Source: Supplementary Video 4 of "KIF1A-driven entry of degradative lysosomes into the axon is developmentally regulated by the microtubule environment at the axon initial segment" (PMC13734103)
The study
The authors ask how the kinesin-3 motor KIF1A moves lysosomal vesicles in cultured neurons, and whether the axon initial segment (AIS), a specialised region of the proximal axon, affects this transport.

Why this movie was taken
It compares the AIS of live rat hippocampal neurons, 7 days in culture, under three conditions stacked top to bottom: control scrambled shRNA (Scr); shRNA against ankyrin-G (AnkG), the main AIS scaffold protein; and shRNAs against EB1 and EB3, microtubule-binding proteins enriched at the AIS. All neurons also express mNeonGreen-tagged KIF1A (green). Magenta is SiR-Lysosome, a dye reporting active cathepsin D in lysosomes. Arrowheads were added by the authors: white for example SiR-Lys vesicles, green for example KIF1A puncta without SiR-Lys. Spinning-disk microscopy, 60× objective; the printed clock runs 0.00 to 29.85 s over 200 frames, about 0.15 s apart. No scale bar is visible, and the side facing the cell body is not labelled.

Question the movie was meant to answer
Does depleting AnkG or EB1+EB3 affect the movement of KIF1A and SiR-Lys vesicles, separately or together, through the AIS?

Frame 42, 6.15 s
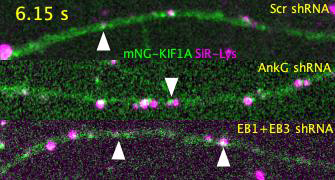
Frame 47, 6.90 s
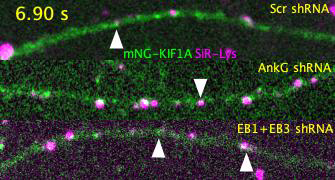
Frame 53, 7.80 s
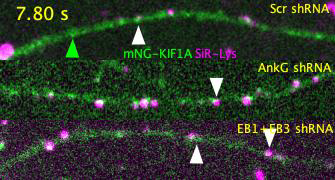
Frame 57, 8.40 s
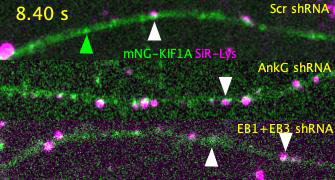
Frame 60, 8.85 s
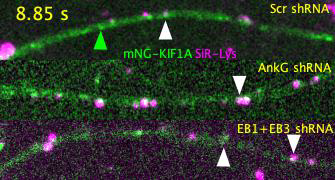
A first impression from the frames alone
Stalled lysosomes often start moving toward the cell body just as an outward KIF1A vesicle meets or passes them. Seen: in the control, a stalled lysosome resumes leftward movement as the marked vesicle reaches it, and a long-parked KIF1A-positive lysosome begins its long leftward run soon after the same vesicle crosses it. In the AnkG-depleted axon, a parked lysosome begins to slip leftward around the time the marked vesicle passes. In the EB1+EB3-depleted axon, a wavering lysosome runs leftward after being crossed, and later turns leftward when a KIF1A-rich vesicle converges on it. There are counter-examples: the two parked lysosomes near the middle of the AnkG axon are passed without leaving, and the EB1+EB3 lysosome ignores the faint vesicle that crosses at about 8 s. Inference: an encounter could trigger return by mechanical dislodging, transfer of motor or adaptor, or release of a tether. Coincidence is the main alternative, because encounters are frequent and these events were picked by eye.

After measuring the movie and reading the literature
Lysosome returns mostly precede the passing vesicle
Some parked lysosomes in the axon start back toward the cell body near the time an outgoing vesicle passes, but in three of the five cited cases they left first, and across five movies departures did not follow crossings more often than chance.

Axonal lysosomes stop and then set off again toward the cell body. The first reader suspected that an outgoing KIF1A vesicle, on passing, sets them off. I made kymographs of each axon, tracked lysosomes, and timed departures and crossings separately.

The parked lysosomes, passing vesicles and leftward runs are real. The order mostly is not. In 4 of the 5 cited events the lysosome was moving before the named vesicle arrived: control frames 53 against 57, and 68 against 78-79; AnkG about 43 against 61; EB1+EB3 80 against 86. In the last, a different faint vesicle crossed at frame 79, a true coincidence. In the fifth event the run followed the crossing (39, then 42), but the lysosome was already heading left.

The strongest evidence against my reading is that, in this movie, parked lysosomes move further left on average after a crossing than after shuffled crossings (p=0.004 to 0.015 at the main threshold, lower at the stricter one). That average is dominated by the control crest lysosome, which left before contact. Medians do not differ. Requiring lysosomes to be parked through contact leaves 2 of 15 going left and p=0.11 (0.053 at the stricter threshold; 0.023 there without that track). In the other four movies, 0 of 56 went left. The movie in which the idea was formed gives a hint; the independent movies do not.

Counting from the departures, 3 of 25 followed a lysosomal crossing within five frames (shuffled 2.6), and 3 of 15 in this movie (shuffled 1.6). KIF1A crossings gave none in excess. Three planted triggers in this movie or five in the pooled set would have been seen, so a rare effect survives and a general rule is not supported.

I also tested the explanation I first favoured, that leaving lysosomes run into more oncoming vesicles. They do not: 9 of 25 met one within 20 frames, against 10 of 25 if held still. Where both met one, the moving lysosome met it sooner in 8 of 8, which may make departures and meetings look linked. Fifteen of 20 departures continued an earlier leftward movement, as mitochondria often do after pauses. What restarts them is untested.

The source paper counts outgoing tracks and, in the passages found, does not analyse encounters. Figures S5 and S6 were viewed; Fig. 6a, the kymographs of this experiment, was not available. Related work describes stalling at obstacles, not release. The trigger is not supported, and interest is low.

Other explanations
(a) Contact triggers return (about 5% as a general rule, about 15% for a rare subset). For: EB f80, AnkG f139 after a crossing at f135, and the raised main-movie mean displacement. Against: order in 4 of 5 cited events, departure counts, and no effect in the other four movies. Needed and not run: raw data, many neurons, perturbation.
(b) KIF1A puncta as trigger. In the KIF1A panels, 1 of 23 departures followed a crossing within 5 frames at threshold 1.2 (null 2.8), 2 at 1.0 (null 3.2), 3 at 0.8 (null 4.1); displacement p=0.08-0.18. No support, but weak puncta on a bright axon may be missed, and I did not plant KIF1A events to test power.
(c) Geometry: lysosomes that leave leftward should meet more outward vesicles. Tested and not borne out as stated: 9 of 25 real tracks met a crossing within 20 frames, 10 of 25 if held still. Where both met one (8 departures), the moving lysosome met it sooner in all 8. So geometry brings meetings closer in time but does not add meetings.
(d) Overlap bias or drift: onsets mostly precede overlap and neighbours stay put.

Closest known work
Nearest opened: PMC6823667 (review), stationary cargo impedes moving cargo in axons, citing Sood 2018 and Che 2016; same kind of encounter, opposite effect (stalling, not release). PMC6579510 (opened): axonal mitochondria continue in the same direction after a pause 77% of the time or more, and pause more near a stationary one; consistent with resumption, different organelle. PMC13734103 (source, opened). PMC10662051 and PMC5132087 (abstract openings only): spontaneous kinesin-3/dynein reversals in vitro; KIF1A-GFP moving both ways with BACE1 cargo. Left as new: nothing established; crossing-triggered return did not appear in my searches, but it is not supported here either.

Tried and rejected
Failed import. The automatic pause rule missed two of the five cited events (EB f42, AnkG f43); both were added and all counts rerun. My first version said geometry explains the impression; the stay-put test did not show more meetings, so that claim is narrowed. My first version also gave the main mean displacement without a p value; it is nominally significant and now reported. Many thresholds, windows and statistics were tried, uncorrected for multiple testing. Tracks were hand-seeded, not exhaustive; a small AnkG lysosome leaving a cluster near f121 was left out because its onset is unresolved. Some tracks (AnkG A5) are outward vesicles that later parked. Departures within a track are not independent. The media-3 DIV3 and media-1 mNG panels were not tracked; pooled panels mix constructs and ages.

